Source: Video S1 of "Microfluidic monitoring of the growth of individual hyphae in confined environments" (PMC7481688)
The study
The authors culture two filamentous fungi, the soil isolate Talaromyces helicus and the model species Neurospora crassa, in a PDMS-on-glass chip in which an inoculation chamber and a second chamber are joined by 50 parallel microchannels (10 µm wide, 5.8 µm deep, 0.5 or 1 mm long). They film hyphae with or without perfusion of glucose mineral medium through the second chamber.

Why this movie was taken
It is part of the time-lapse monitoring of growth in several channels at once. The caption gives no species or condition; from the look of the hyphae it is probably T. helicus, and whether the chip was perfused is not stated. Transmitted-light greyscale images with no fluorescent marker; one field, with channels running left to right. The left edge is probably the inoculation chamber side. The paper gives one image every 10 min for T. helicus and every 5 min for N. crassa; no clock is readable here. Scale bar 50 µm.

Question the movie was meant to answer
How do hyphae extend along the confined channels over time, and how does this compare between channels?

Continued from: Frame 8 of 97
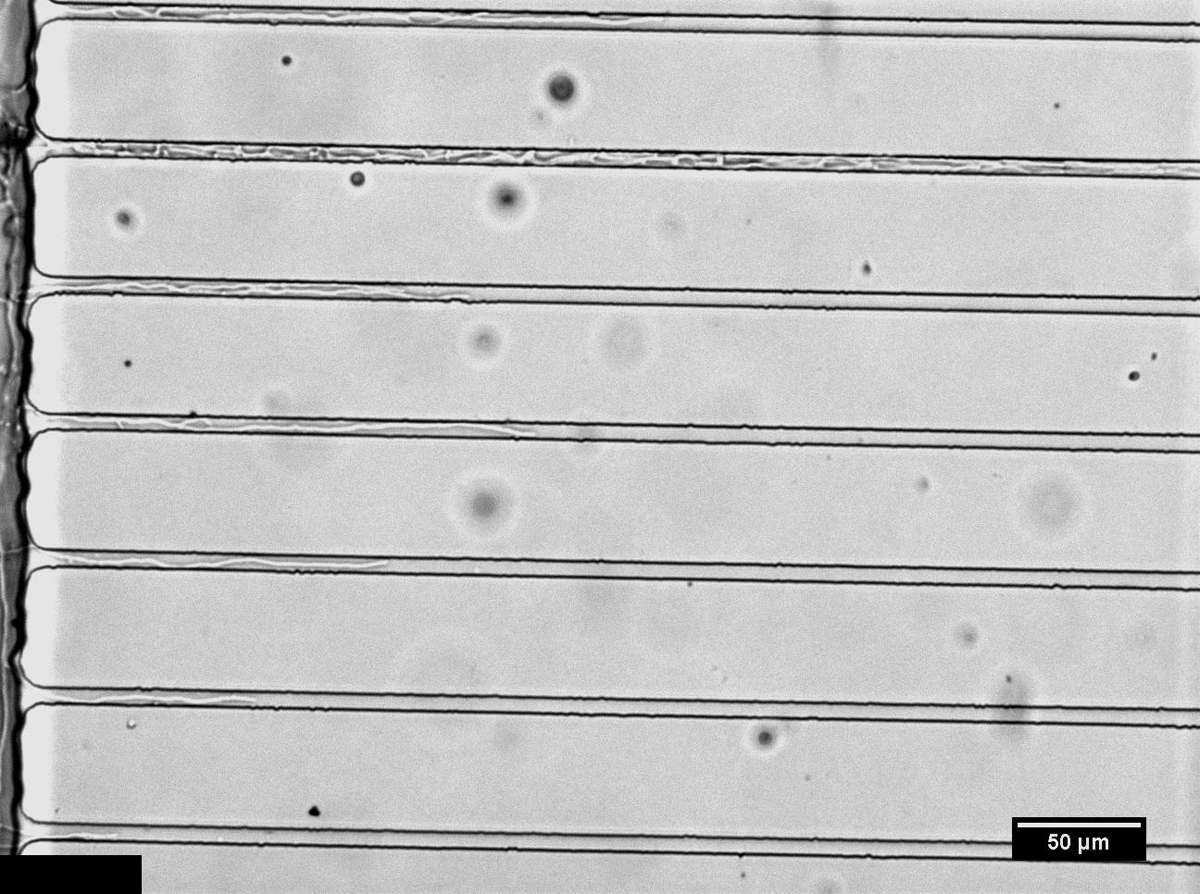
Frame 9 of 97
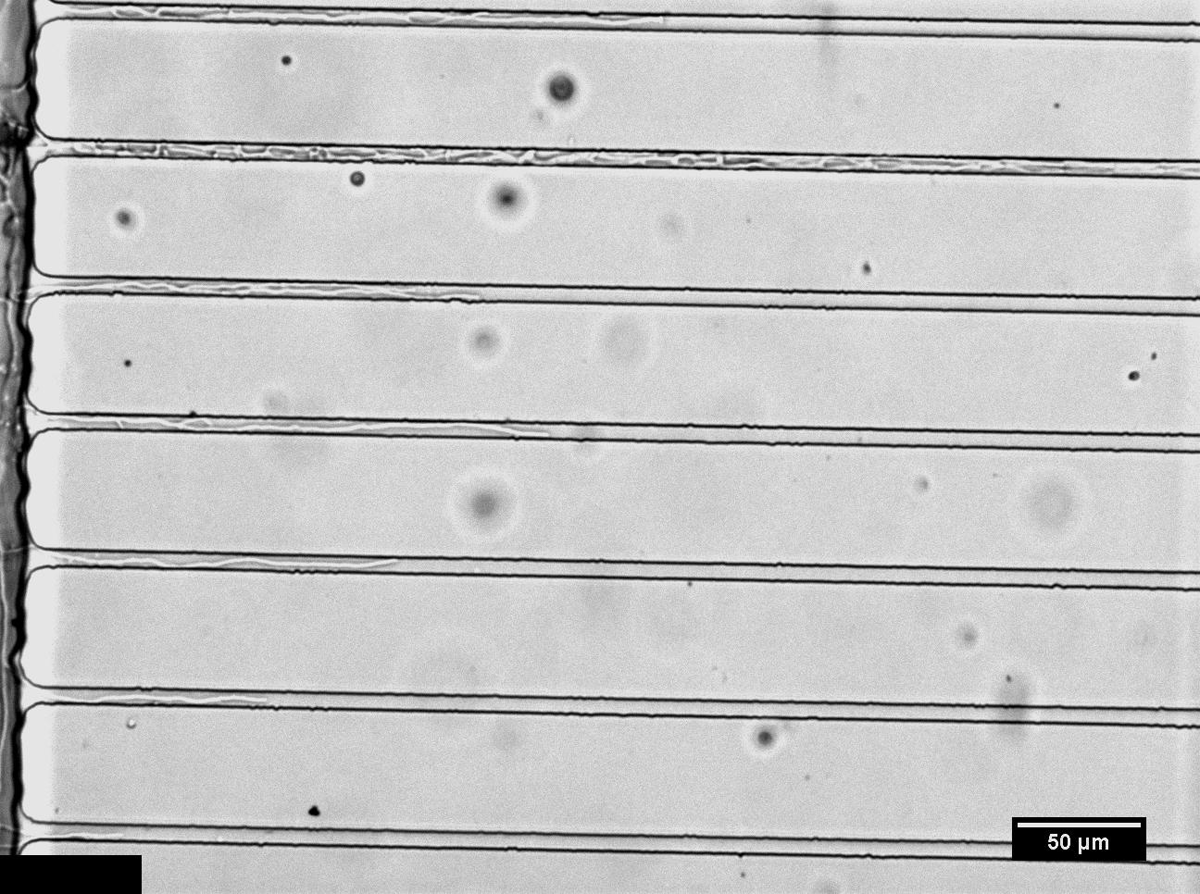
The longest hypha, in the top channel, has all but stopped where its apex meets the side wall, while the other leaders keep growing by steady tip extension. Its tip moves less than about 1 µm, against 5 to 6 µm in the fourth and sixth channels and about 4 µm in the third and fifth. The stall follows a short step as the tip reached the wall, so contact is the likelier cause than distance from the entrance. A tip pressed against a barrier may have to shift its site of vesicle delivery before it can extend in a new direction.

The fifth hypha is now bending gently toward one side wall, with its apex closing to within about 2 µm. It may soon slide along the wall, as the third did, while turgor and secretion keep pushing its soft tip forward. A gently weaving hypha in a straight channel should meet a wall sooner or later.

The lowest hypha adds about 2 µm and remains the slow one. In the second channel a hypha keeps lengthening along one side wall past its older neighbours.

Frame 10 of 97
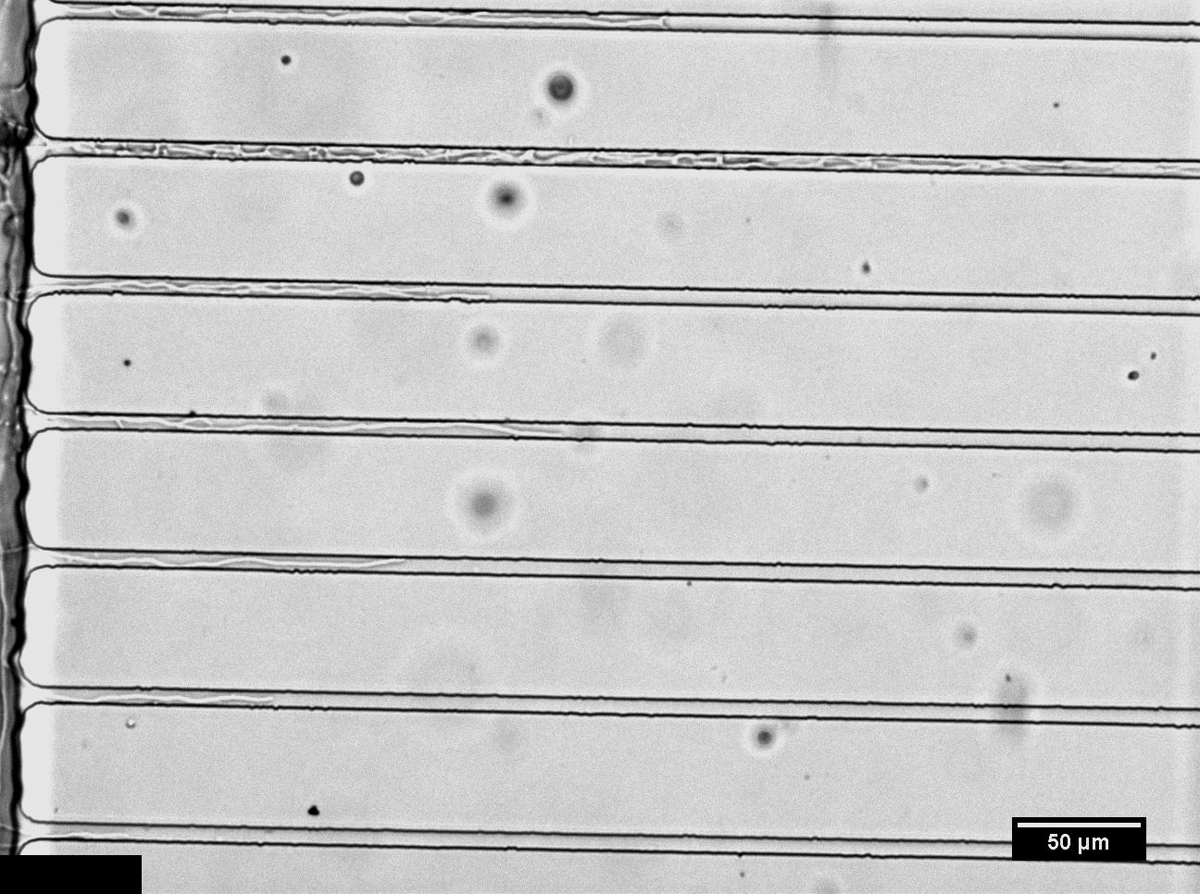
The longest hypha, in the top channel, is escaping its wall contact by turning. Its apex, nearly still in the last interval, now swings away from the side wall and across the channel, leaving a sharp bend and gaining about 2 to 3 µm. In *N. crassa*, contact with a barrier displaces the Spitzenkörper, and hyphae keep growing by following the surface (PMC6613077); a similar shift in the site of secretion is a plausible reason for the pause here, but nothing in this movie reports it.

The other tips are still extending. The apices in the third and fourth channels gain about 5 to 6 µm and the fifth and sixth about 3 µm. The fifth has all but reached a side wall, which could explain its smaller step. The sixth slows as much in mid-channel, so wall contact is not the only source of variation; fluctuating vesicle delivery is another, with measurement error of similar size.

The lowest hypha adds about 2 to 3 µm. In the second channel the hypha along the side wall is still advancing.

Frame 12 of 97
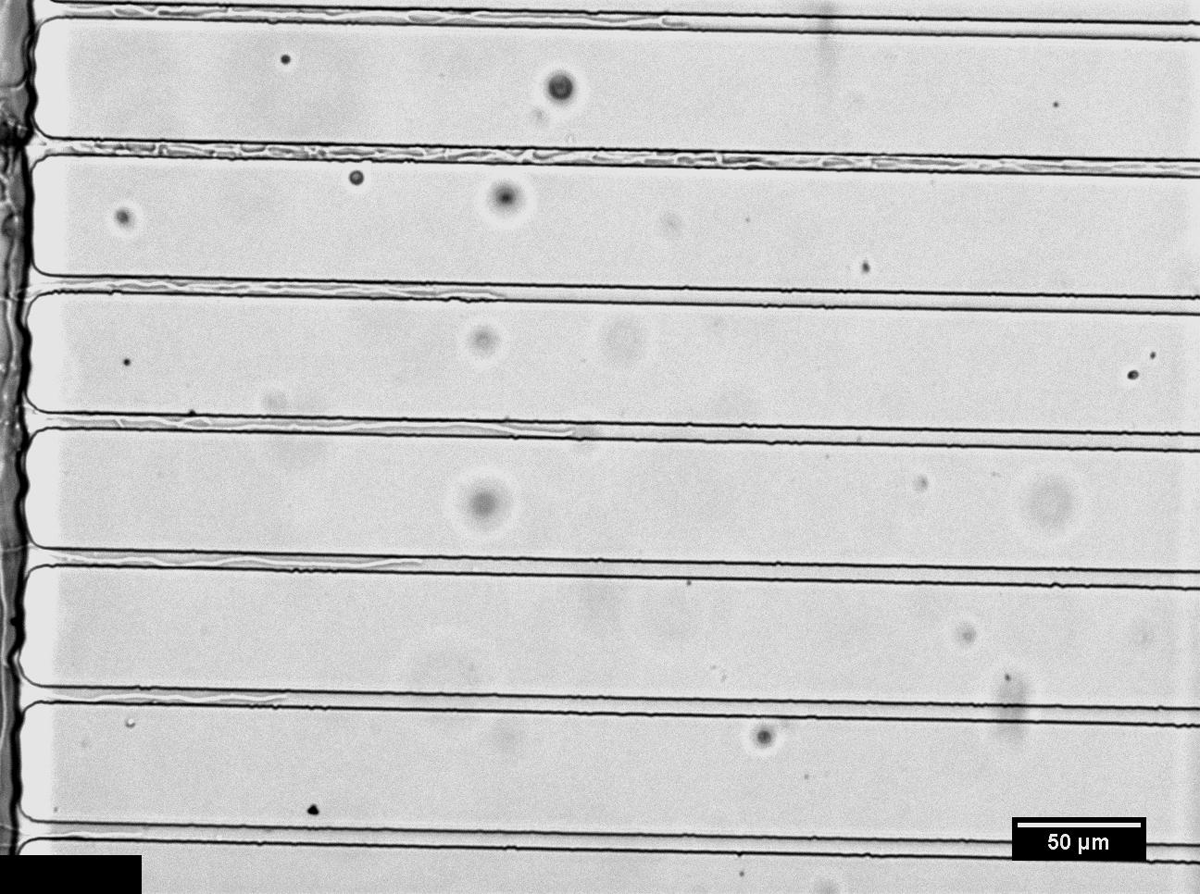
The longest hypha, in the top channel, has recovered from its wall contact. After turning across the channel its apex adds about 8 µm over two intervals, back to roughly 4 µm each, so the stall was local and brief and again argues against a supply limit set by distance. The fifth hypha has come through its own contact without stalling: its apex runs along the side wall and gains about 7 µm. The third also adds about 7 µm and the sixth about 6 µm.

The fourth is now the slow one, adding only about 5 µm while its tip turns off the side wall it has been following. Contact therefore seems to cost speed mainly when a tip has to turn, and little when it slides along the wall at a shallow angle; two cases are thin evidence.

The lowest hypha gains about 5 µm over the two intervals and may be speeding up, though glare near the entrance makes its tip hard to place. In the second channel a hypha is still lengthening along one side wall.

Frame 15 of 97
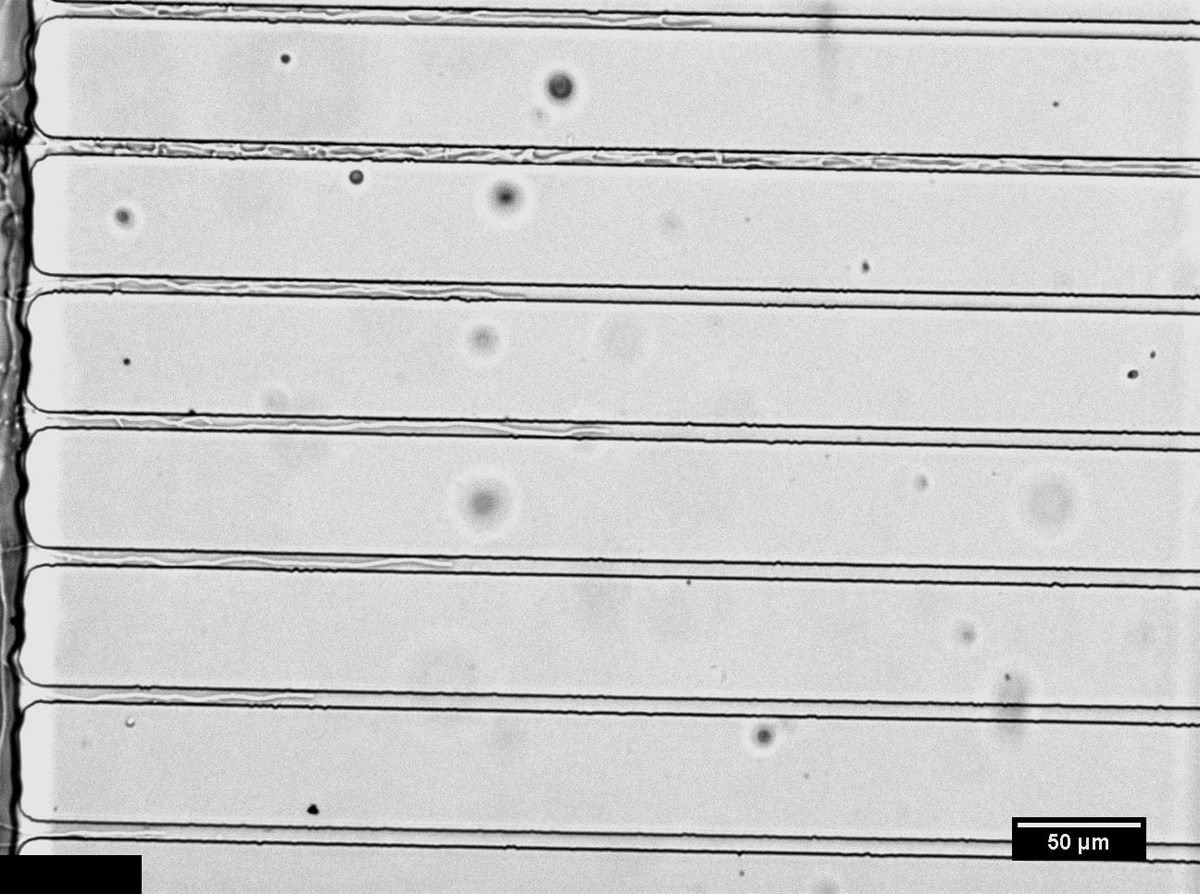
The five leading hyphae are still extending at their tips, and their rates have separated a little over these three intervals. The fourth gains about 15 µm, near 5 µm per interval, having finished its turn off the side wall, and the fifth about 12 to 13 µm now that its apex has left the wall. The sixth and the longest hypha, in the top channel, each add about 10 to 11 µm, and the third about 8 µm.

Distance does not explain this ranking, because the fourth hypha is longer than the third and nearly twice as fast. The two fastest apices are those that have just moved clear of a wall, while the third and top ones lie close to one, so repeated redirection of the soft tip may be costing some speed.

The lowest hypha gains roughly 10 µm, close to its neighbours at last, which fits a young apex building up its secretory supply. In the second channel the hypha advancing along the side wall reaches the edge of the field, and another follows well behind it.

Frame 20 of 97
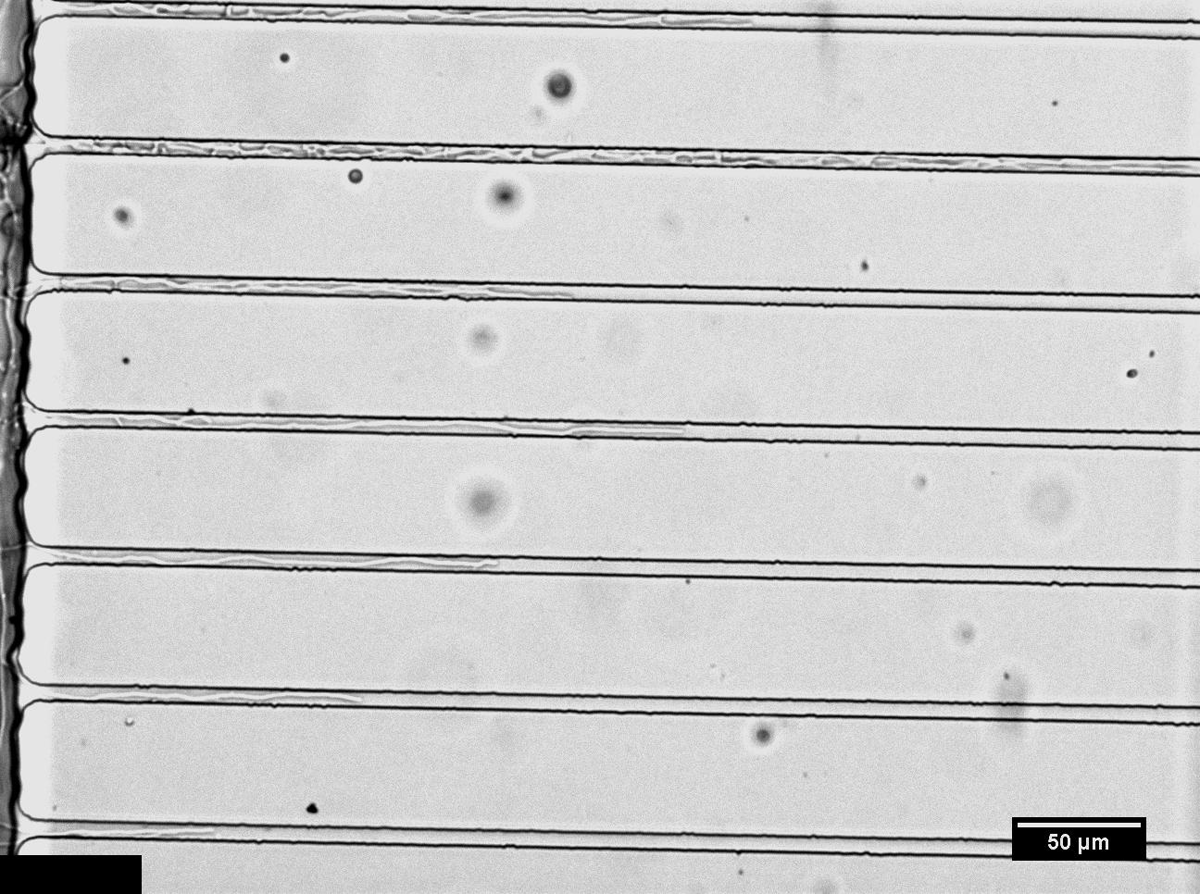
The hypha in the fourth channel is now outpacing its neighbours. Its apex gains roughly 30 µm over five intervals, about 6 µm each, while the tips in the top, third, fifth and sixth channels gain only about 17 to 20 µm, or 3.5 to 4 µm each. It has cut the longest hypha's lead from about 40 to 28 µm, so entry time alone no longer explains the ranking. Its new stretch is nearly straight and clear of the walls; this apex may be receiving more vesicles or losing less time to turning, though neither can be tested here.

The other four tips have converged in pace. The top and sixth hyphae stay about 160 µm apart, again arguing against a distance limit.

The lowest hypha has gained roughly 20 µm, fully matching its neighbours. Its steps have grown gradually since the start, so its earlier slowness probably reflected a young apex still building up its secretory supply.

In the packed second channel a later hypha is working its way along one side wall at about 3 µm per interval, so crowding by older hyphae does not block new growth.

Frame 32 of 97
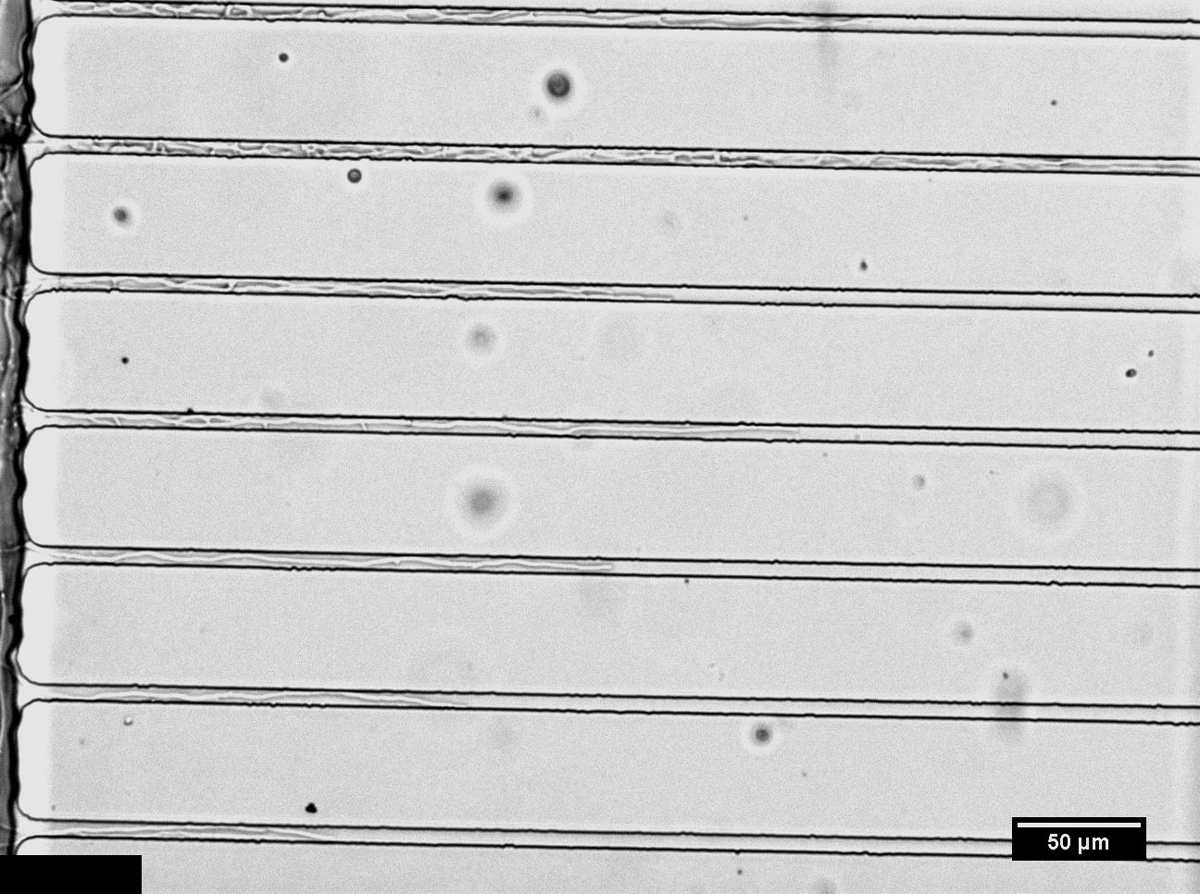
The leading hyphae keep advancing by tip growth, and the fourth has lost its speed advantage. Over twelve intervals the apices in the top, fourth and fifth channels each gain about 47 to 49 µm, the lowest about 51, the sixth about 44 and the third about 41 µm, or 3.4 to 4.3 µm per interval. The top tip stays nearly 30 µm ahead of the fourth. The fourth hypha's faster spell was therefore transient, and the remaining stagger again fits mainly different entry times.

Most leaders now run slightly below their early pace, long and short alike, while the lowest, once the slowest, is the fastest. A mild fall in nutrient supply is possible, but the lowest hypha's gain does not fit a slowdown of the whole colony.

About 85 µm inside the third channel, a crosswise marking appears on the older hypha and then stays put. It is probably a septum or branch base, but no lateral apex is resolved. In the second channel a late hypha continues along the side wall past the older ones, covering about 40 µm.

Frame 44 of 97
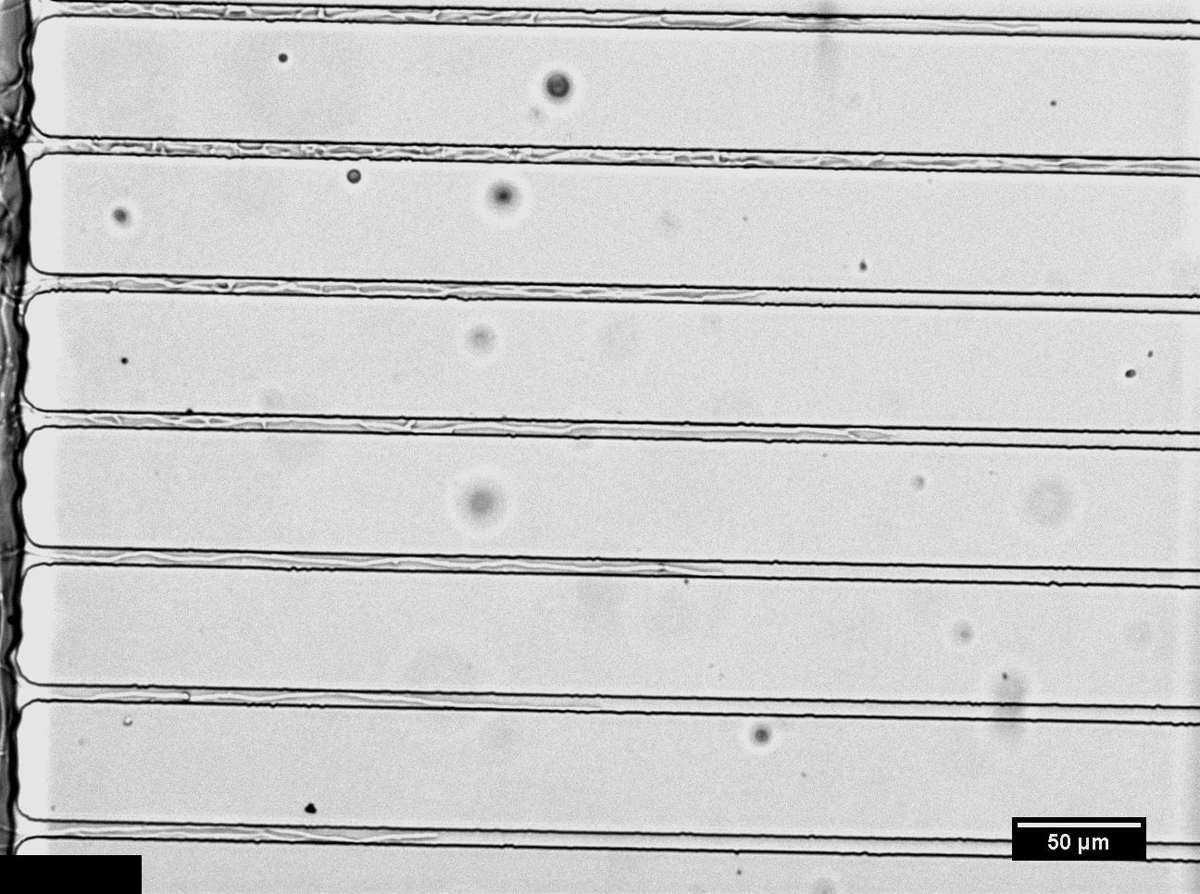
The longest hypha, in the top channel, has become the fastest, which argues strongly against a supply limit set by distance from the entrance. Its faint apex gains roughly 70 µm over twelve intervals, doubling its lead over the fourth to about 60 µm. The sixth gains about 54 µm, and the third, fourth, fifth and lowest about 38 to 45 µm. Speed differences now add to entry times, and a slowdown shared by all looks less likely.

The hyphae are also starting to branch behind their tips. A rounded bud appears early about 65 to 70 µm inside the sixth channel, and crosswise outlines form on the older top hypha about 170 and 205 µm inside. A compact mark develops on the fourth about 155 µm inside. Another forms on the fifth when its tip is only about 10 µm ahead, and lies about 25 µm behind by the end; the tip does not pause. These marks stay put as the apices advance, so they are probably branch initials, though some could be septa.

In the second channel the late hypha along the side wall leaves the field after crossing the crowded stretch at about 3 to 4 µm per interval.

